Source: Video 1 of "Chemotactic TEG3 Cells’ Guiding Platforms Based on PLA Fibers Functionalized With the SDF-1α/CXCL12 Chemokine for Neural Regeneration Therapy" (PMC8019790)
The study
The authors make aligned electrospun nanofibers of the polymer PLA (poly(l/dl-lactic acid)), in several diameters and with or without the attached chemokine SDF-1α/CXCL12. They study the attachment, shape and movement of TEG3 cells on them. TEG3 is an immortalized line of rat olfactory ensheathing cells, glia considered for transplantation after spinal cord injury.

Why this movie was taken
It is part of the basic description of TEG3 cells with PLA fibers about 950 nm in diameter. It is a single greyscale transmitted-light view (it looks like phase contrast), with no fluorescent marker visible; the long, roughly horizontal lines are the fibers. The coating under the fibers is not stated for this movie; it is probably laminin, a permissive substrate. The methods give a 20X objective and one image every 8 min for 25 h, but it is unsure that the whole run is shown. No clock or scale bar is visible; black bands above and below are only padding.

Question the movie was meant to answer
How do TEG3 cells behave over time in the presence of 950 nm PLA fibers, in contact, shape and position?

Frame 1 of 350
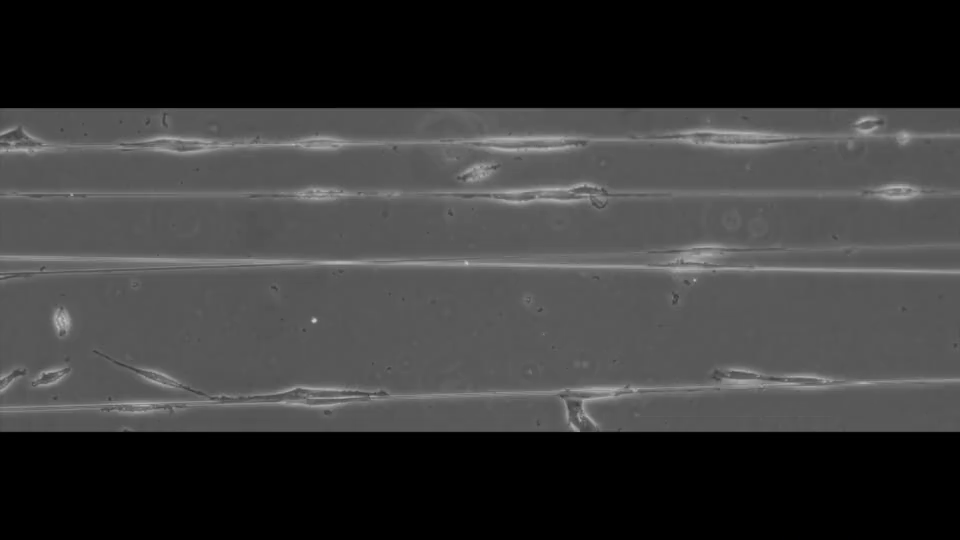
TEG3 cells are olfactory ensheathing glia, the cell type that in the nose wraps olfactory axons and accompanies them into the brain. Here they meet PLA fibers about 950 nm wide, far thinner than a cell, lying across a flat, probably laminin-coated surface. In other adherent cells, integrin adhesions and actin assemble along such a narrow ridge; protrusion across it is disfavoured, so the cell polarizes along one axis, a response called contact guidance. The movie asks whether fibers capture these glia, stretch them and channel their movement.

Guidance is already established at the start, so initial attachment was missed. Most cells sit on fibers as slender spindles, their bodies drawn out and tapering into fine processes that follow the fiber. The few cells in the gaps are mostly shorter and point in various directions, which makes them a useful internal comparison. Two cells near the lowest fiber appear to be in between: one long, oblique cell reaches it with one end, and another has a broad body off the fiber but extends along it where they meet. They could be boarding, leaving or simply bridging; one frame cannot tell. Nor does elongation show that any cell is moving.

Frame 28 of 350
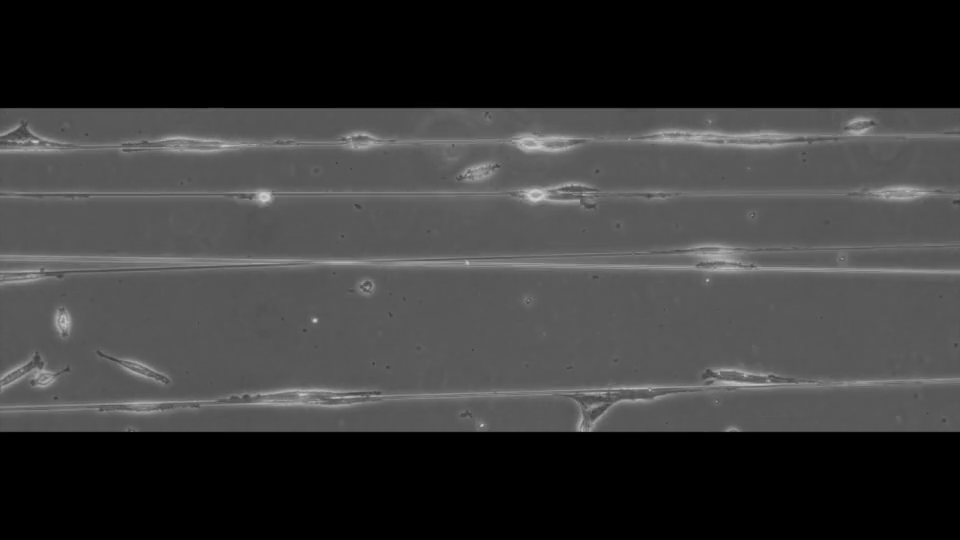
Fiber-held TEG3 cells are giving up their stretched shape, showing that contact guidance here is a reversible balance between adhesion and contraction. For most of the interval they barely travel; then, late on, several shorten. On the second fiber, one cell draws in its rear and ends as a small, bright, rounded body about a cell length away, behind a process still lying along the fiber. A neighbour further along also retracts one end and rounds up, and two top-fiber cells shorten, one shifting along its fiber. Actomyosin contraction with release of rear adhesions would explain the movement; rounding could equally be early mitosis or detachment, which only daughters, respreading or loss would settle.

The oblique cell earlier seen touching the lowest fiber has let go: its reaching end snaps back, the cell compacts, then partly re-elongates while staying oblique. The broad cell there instead extends further along the fiber, keeping a foot off it. The other gap cells hardly move.

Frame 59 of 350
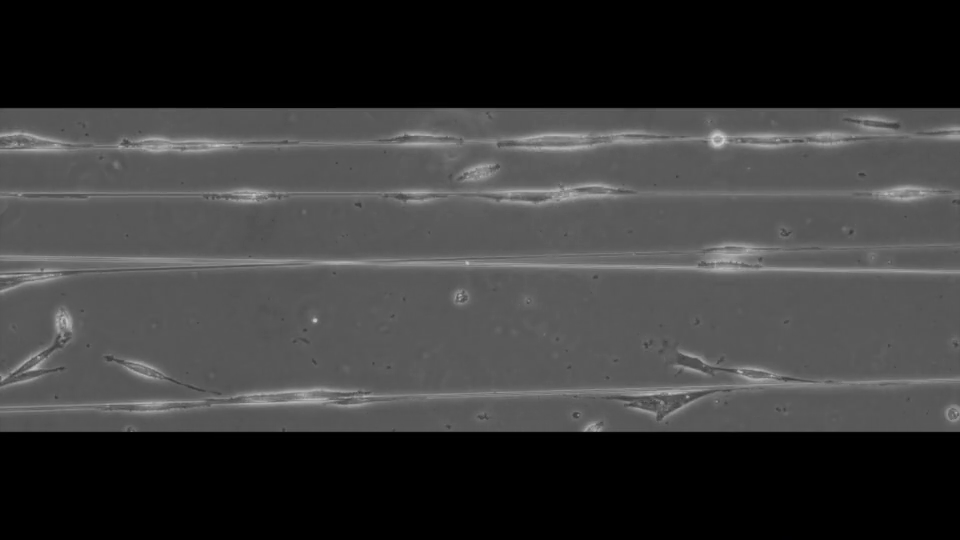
At least one rounding was mitosis, so TEG3 cells divide while held on a fiber. On the second fiber, the rounded neighbour becomes two-lobed, then two cells flatten and separate along the fiber; the leading one briefly compacts again. Contact guidance probably aligns the respreading daughters, though one case cannot show that the fiber set the division axis. The other rounded cell on that fiber simply re-elongates as one, supporting transient contraction rather than detachment.

On the top fiber, a rounding cell also turns two-lobed before stretching out, a likely division, but crowding hides the daughters. Another cell has just rounded further along. A shorter top-fiber cell advances about a cell length, so the fiber is also a track.

At the lowest fiber, the oblique gap cell regrows a thin process to contact. The broad cell's off-fiber "foot" now looks more like a second cell, which separates and moves away. The cell above broadens its off-fiber end, so capture is incomplete.

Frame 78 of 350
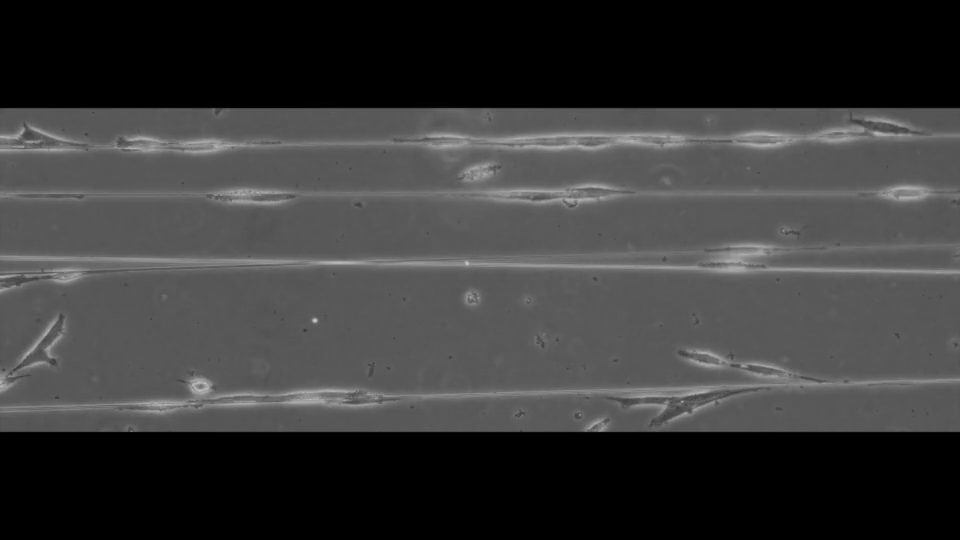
Cell division and guided movement are now proceeding side by side. On the top fiber, the cell that had just rounded becomes two-lobed and separates, and a second cell further back then does the same. Both pairs separate along the fiber and flatten onto it, strengthening the link between fiber direction and daughter placement, although neighbours crowd the outcome.

On the second fiber, the daughter that led away from the earlier division shortens, rounds by frame 66 and slides on in the same direction, more than a cell length, until it meets its neighbour by 74 and respreads against it. Actomyosin contraction with weakened adhesion probably allows this fast, compact movement; it stays a single body throughout, so this rounding is not a second mitosis. The two cells can hardly be told apart afterwards.

The oblique gap cell keeps its foothold at the lowest fiber, then abruptly pulls its rear in and gathers into a bright body beside it. It now puts out small processes, so mitosis is unproven. Another gap cell touches the top fiber with one end, whereas the broad cell on the lowest fiber pushes a foot outward again: guidance remains reversible.

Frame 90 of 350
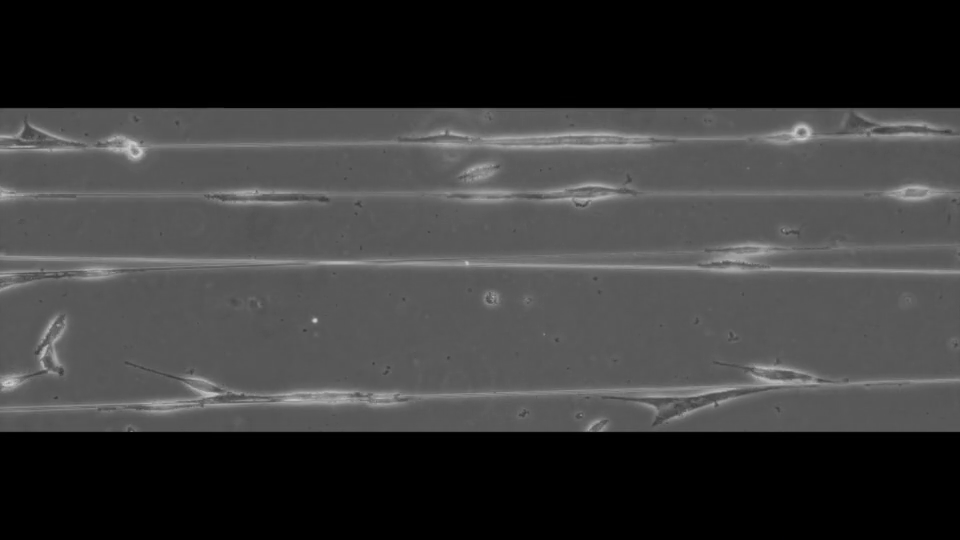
TEG3 cells keep switching between extension and contraction, and fiber-held cells are not spared. At the near end of the top fiber, two elongated neighbours collapse together between two consecutive images (frames 81 and 83, about 8 min if the stated interval holds) into touching bright bodies. One starts to flatten again while the other stays round beside it. Because both were already separate cells, this looks like shared loss of tension and recoil, not a fresh division. Further along, another cell rounds beside a neighbour; it has not become two-lobed, so mitosis remains open.

The oblique gap cell settles last note's question: it respreads as one cell, with a foot on the lowest fiber and a long process reaching away, so its rounding was contraction. Nearer the far end, the cell above that fiber draws in its outer end and shifts its body toward the fiber, consistent with boarding.

Guided extension is slower: a second-fiber cell lengthens its leading end while its rear holds, and a third-fiber cell body creeps along its process.

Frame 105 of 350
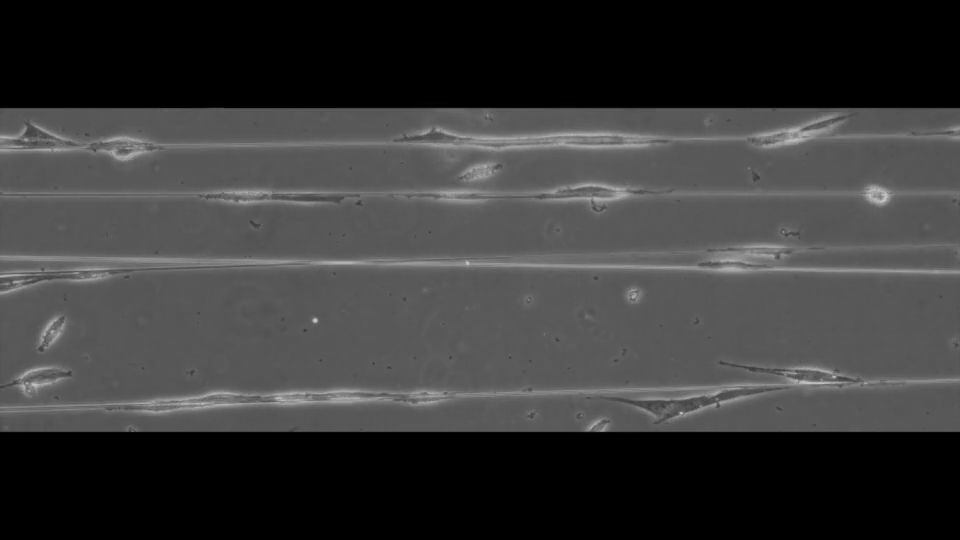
Capture by the fiber completes for one TEG3 cell while others let go. The oblique gap cell on the lowest fiber first shortens its outward process, then between frames 97 and 100 swings its body onto the fiber and is stretched along it. Probably the fiber foothold won the tug-of-war once the free end's adhesions failed.

On the second fiber, a spindle collapses into a smooth sphere within two frames of 93, stays round and anchored until 103, then turns irregular, almost lobed. That sustained rounding suits mitosis better than brief recoil, but separate daughters are not yet visible.

On the top fiber, the elongated neighbour of the rounded cell abruptly resolves into two compact bodies at 95, probably two overlapping cells recoiling apart. One meets the rounded cell and they extend together off the fiber at an angle; the other re-elongates along it. The near-end bright pair flattens into a spindle-shaped mass. Two gap cells also break contact, without aligning.

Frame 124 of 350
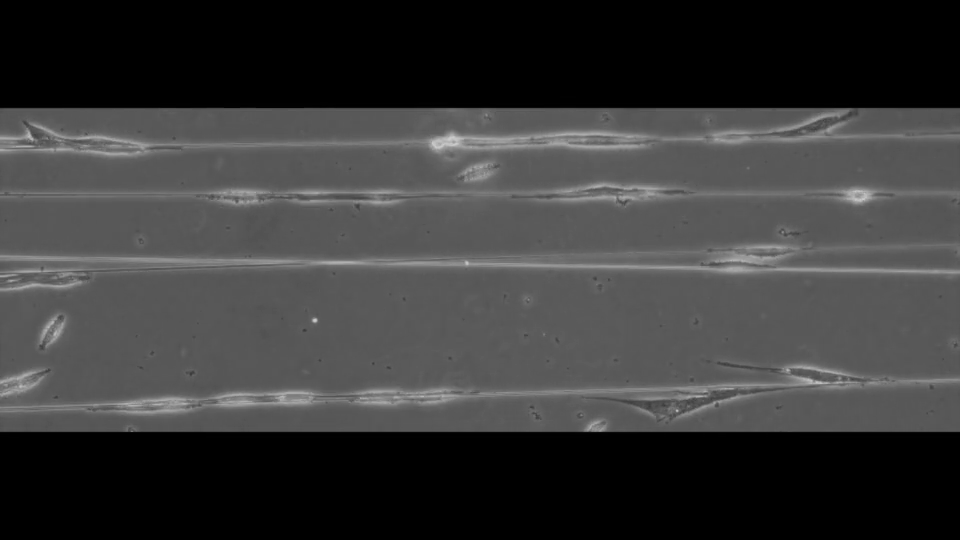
The sustained rounding on the second fiber was mitosis: the sphere becomes two-lobed along the fiber by frame 108. The daughters then stay together rather than parting. By 115 one flattens onto the fiber while the other remains a small bright ball at its side, and by 124 slender processes run both ways along the fiber from a bright, unresolved centre. Fiber adhesion thus seems to re-polarize cells almost as soon as they divide.

On the top fiber, an elongated cell retracts its long free end and rounds up between 111 and 115. By 119 it is two-lobed, a likely second division, but with its lobes stacked steeply across the fiber; by 124 they have swung most of the way along it. The fiber therefore need not set the division axis, and alignment here follows within about two images.

On the second fiber, a short spindle recoils between 111 and 115 into a round body against its neighbour, then re-extends by 118. That speed favours released tension over mitosis. The lowest-fiber cells, by contrast, slowly spread out into a longer chain.

The small round body crossing the wide gap is probably unattached and drifting, since it never spreads. Two spindle-shaped gap cells hardly move.

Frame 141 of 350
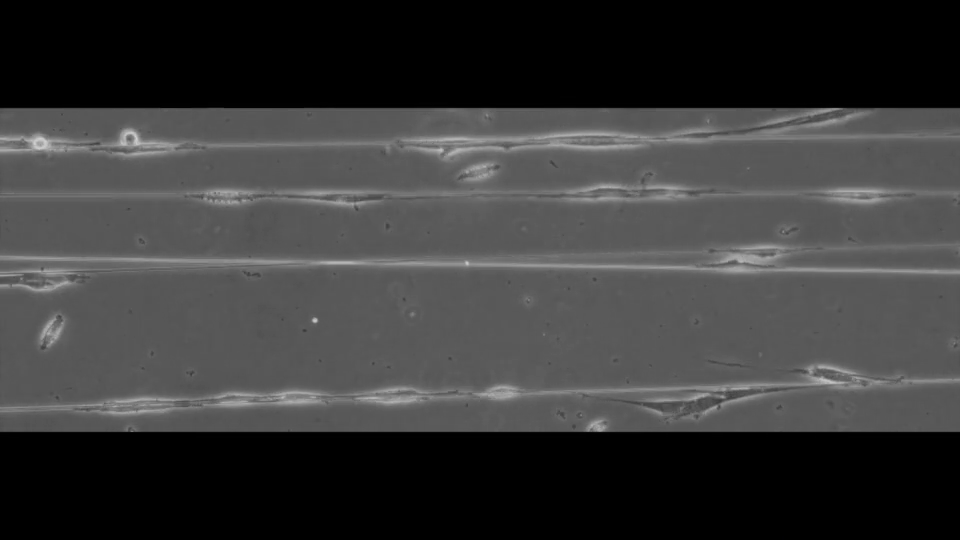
Fiber-held TEG3 cells recover quickly from compaction, consistent with renewed adhesion and protrusion along the fiber. On the second fiber, the post-mitotic cluster flattens by 133 and lengthens into a slender spindle by 141. The daughters probably overlap, since two outlines cannot be separated. The two-lobed cell on the top fiber also respreads along it, putting out a short side foot; separate daughters are not resolved.

The cell above the lowest fiber loses its outer anchor: its long off-fiber process thins and parts between 138 and 141, the body recoils toward the fiber, and a detached length of process stays stuck to the flat surface. Tension toward the fiber probably exceeded the process's strength before its adhesion failed.

At the near end of the top fiber, a cell rounds between 130 and 135. A second body swells out of the spread neighbour at 136 and is a sphere perched on it by 138, so a second rounding is more likely than division or drift.

On the lowest fiber, a short cell emerges ahead of the chain by 135. Without visible rounding, this is more likely an overlapping cell moving clear than a new division. The gap cell near the edge recoils by 127, re-extends, then leaves view after 138, so unguided cells can move too.

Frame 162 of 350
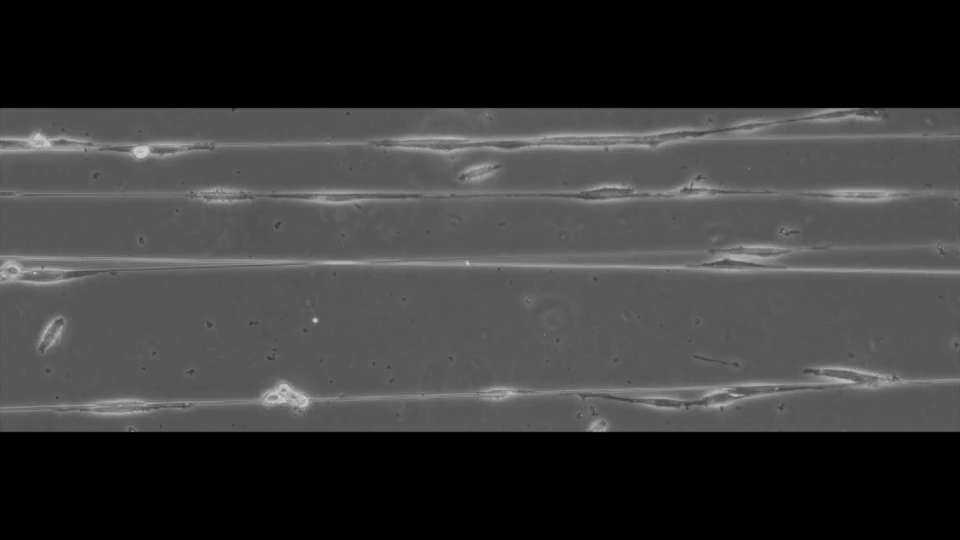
Lowest-fiber TEG3 cells show that a stretched chain can collapse one cell after another. Between frames 145 and 148, consecutive images or nearly so, the fourth cell from the near end recoils along the fiber into its neighbour. Two bright bodies are touching by 151, and by 162 the next cell has joined, leaving a three-lobed clump and one spindle behind it. Contractile recoil through cell-cell contacts is probable: the three lobes match three bodies that were already separate in the chain, so no division is needed to explain them.

Near the top fiber's near end, both round bodies turn two-lobed, one by 148 and the other by 155, then begin flattening. This favours division over drifting, without resolving the daughters.

On the second fiber, the long mid-fiber body resolves into two cells, and the farther one moves ahead along the fiber. Neither rounds, so overlapping cells are probably sliding apart. The post-mitotic cluster toward the far end stays a single spindle.

The broad lowest-fiber cell slims toward the fiber between 159 and 162, and the top-fiber side foot is withdrawn, so alignment tightens there. The two spindle-shaped gap cells hardly move.

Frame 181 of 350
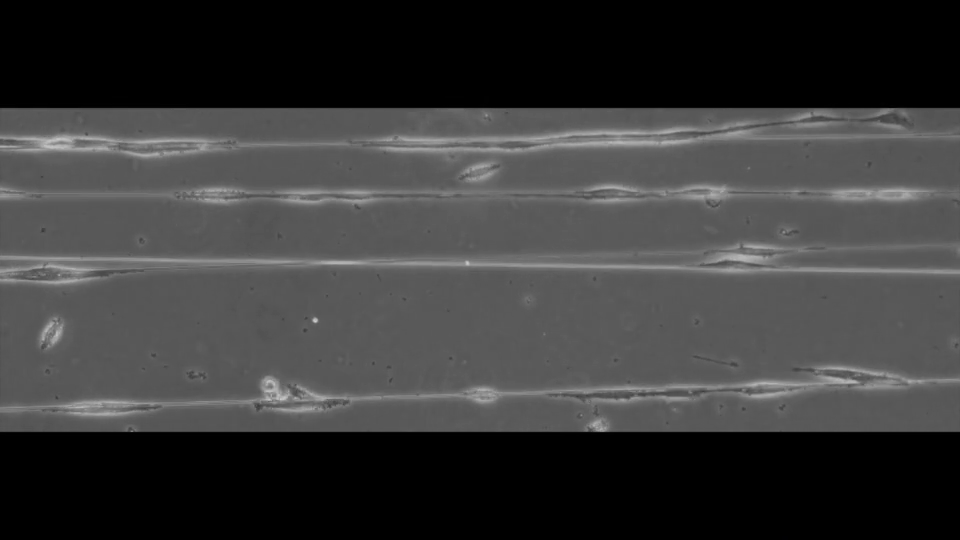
Mitosis now briefly overrides guidance on the lowest fiber, then yields to it. The broad body there proves to hold more than one cell: part of it rounds into a smooth sphere between frames 162 and 165 while a spindle on its near side stays stretched. The sphere stays round at 168, turns irregular and blebbed by 171, and by 175 has become two flattened patches that stretch along the fiber. Blebbing is common in other cells as they divide and respread, so division is likely, though neighbours hide the daughters' outlines. The slimming I read as tightening alignment was thus probably pre-mitotic retraction.

The three-lobed clump loosens from about 168: part of it elongates along the fiber, while one round body stays perched at its side, so recoil did not end adhesion. On the third fiber, a sphere at the near end is two-lobed along the fiber at 169 and flattening by 172, another likely division. The top-fiber pair also respreads into spindles.

Toward the second fiber's far end, the spindle left by the frame-108 division resolves into two bodies without rounding again. These are probably its overlapping daughters, at last sliding apart along the fiber. The two spindle-shaped gap cells stay put.

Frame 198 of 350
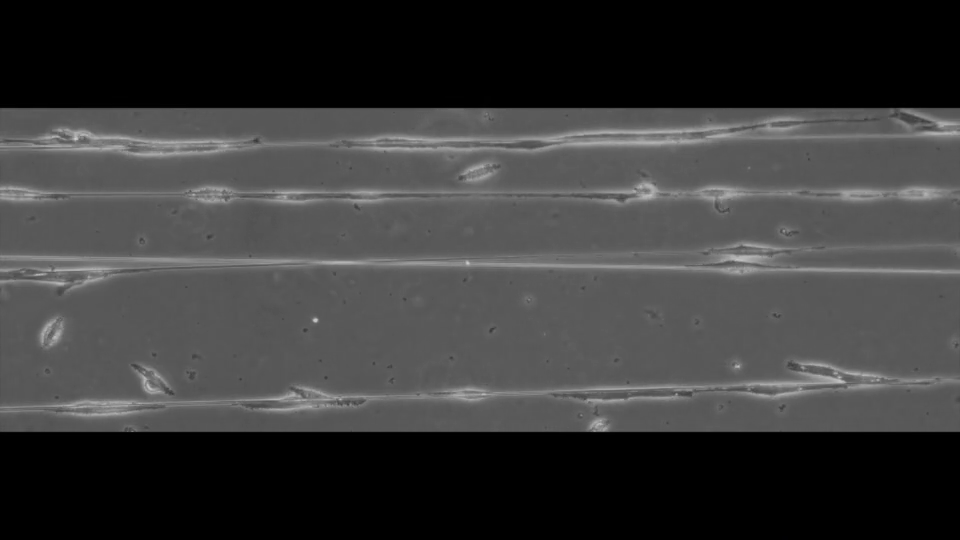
Rounding loosens a TEG3 cell's hold on its fiber enough for it to escape. The body perched beside the lowest-fiber clump appears as two touching round bodies by 184, probably daughters of a division, though two already separate cells are possible. The pair shifts along the fiber until 189; by 192 a compact body lies off the fiber in the gap. By 195 it sends out a process and by 198 forms an oblique spindle with a rounded part attached, probably the unspread partner. Contrary to my last note, this body's adhesion was weak. The flat surface permits re-adhesion and polarization, but without fiber alignment.

The clump left behind stretches further along the fiber. On the second fiber, a spindle rounds at 189, stays compact through 195, then turns irregular; mitosis remains open. At the top fiber's far end, the broad leading end advances outward, trailing a thin connection. A third-fiber cell puts out a side foot by 198, while the two established gap spindles stay put.

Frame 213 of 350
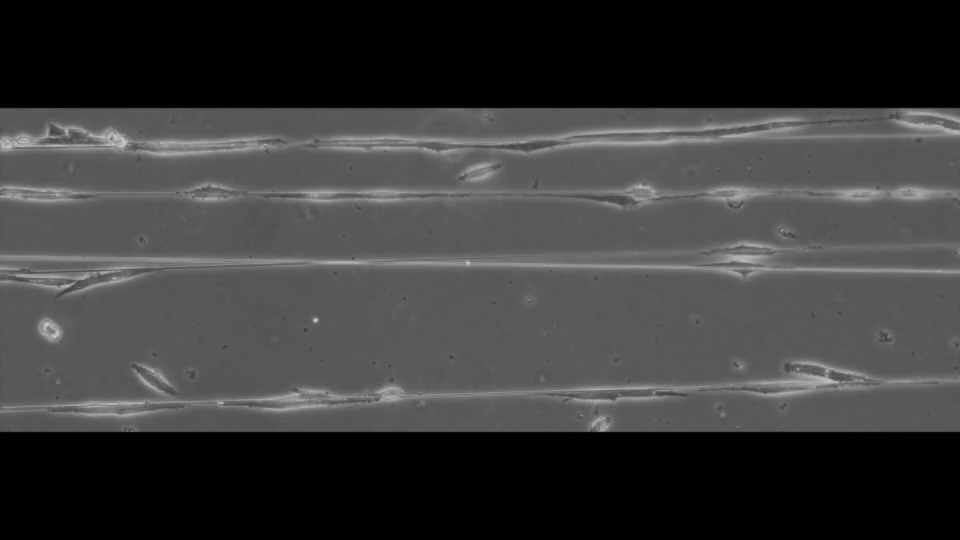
Rounding consistent with mitosis now occurs off the fibers too: one of the established gap spindles becomes a smooth sphere by frame 203, stays round through 211 and is slightly elongated at 213. Separate daughters are not visible yet, but such rounding clearly does not require a fiber. At the top fiber's near end, another cell rounds by 205, holds a sphere through 211 and turns irregular at 213, also a likely division.

The lowest-fiber spindle instead compacts by 203 and travels more than a cell length along the fiber to the neighbouring cluster, becoming less rounded on arrival. Partial release of adhesion with retained fiber contact probably allows this tracked movement.

The escaped cell is a single smooth spindle by 201, so its rounded part was not clearly an unspread partner. On the third fiber, a gap opening by 203–205 suggests the "side foot" is the end of a separate oblique cell. The second-fiber compact cell slowly re-extends without visible daughters.

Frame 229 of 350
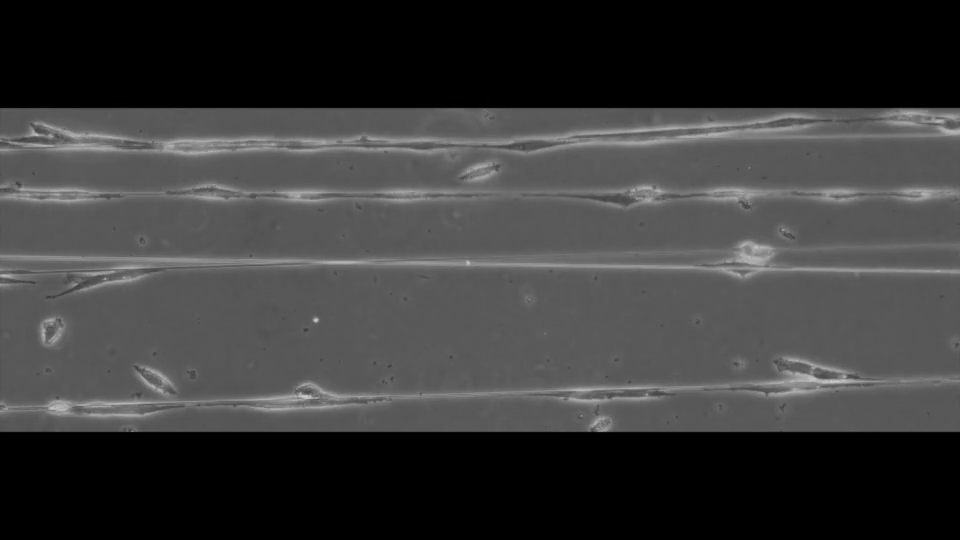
Cell division continues on the fibers, and a clear case shows that the fiber does not dictate its axis. At the far end of the third fiber, on the faint strand beside it, a spindle compacts by frame 218, stays a smooth sphere at 221 and 224, then elongates across the fiber into a two-lobed shape at 226. By 229 it is flattening into a broad body with its daughters unresolved. Like the steep lobes near 119, this weakens the link between fiber direction and division axis: alignment may come partly during respreading.

On the lowest fiber, the compact cell keeps going in the direction it took before, now gliding over its neighbours by several times its own width before settling against one of them by 229. This is probably a cell body moving on cells as well as on fiber. From 222, a second compact body enters at the near edge and slides along the same fiber to its first neighbour, so two cells now travel toward the chain from opposite sides.

The rounded gap cell respreads as one small irregular body, so its division remains unproven. The top-fiber rounded cell flattens into a spindle, also without resolved daughters. Near the third fiber's near end, the neighbour of the oblique cell pulls away between 218 and 221, confirming two separate cells.

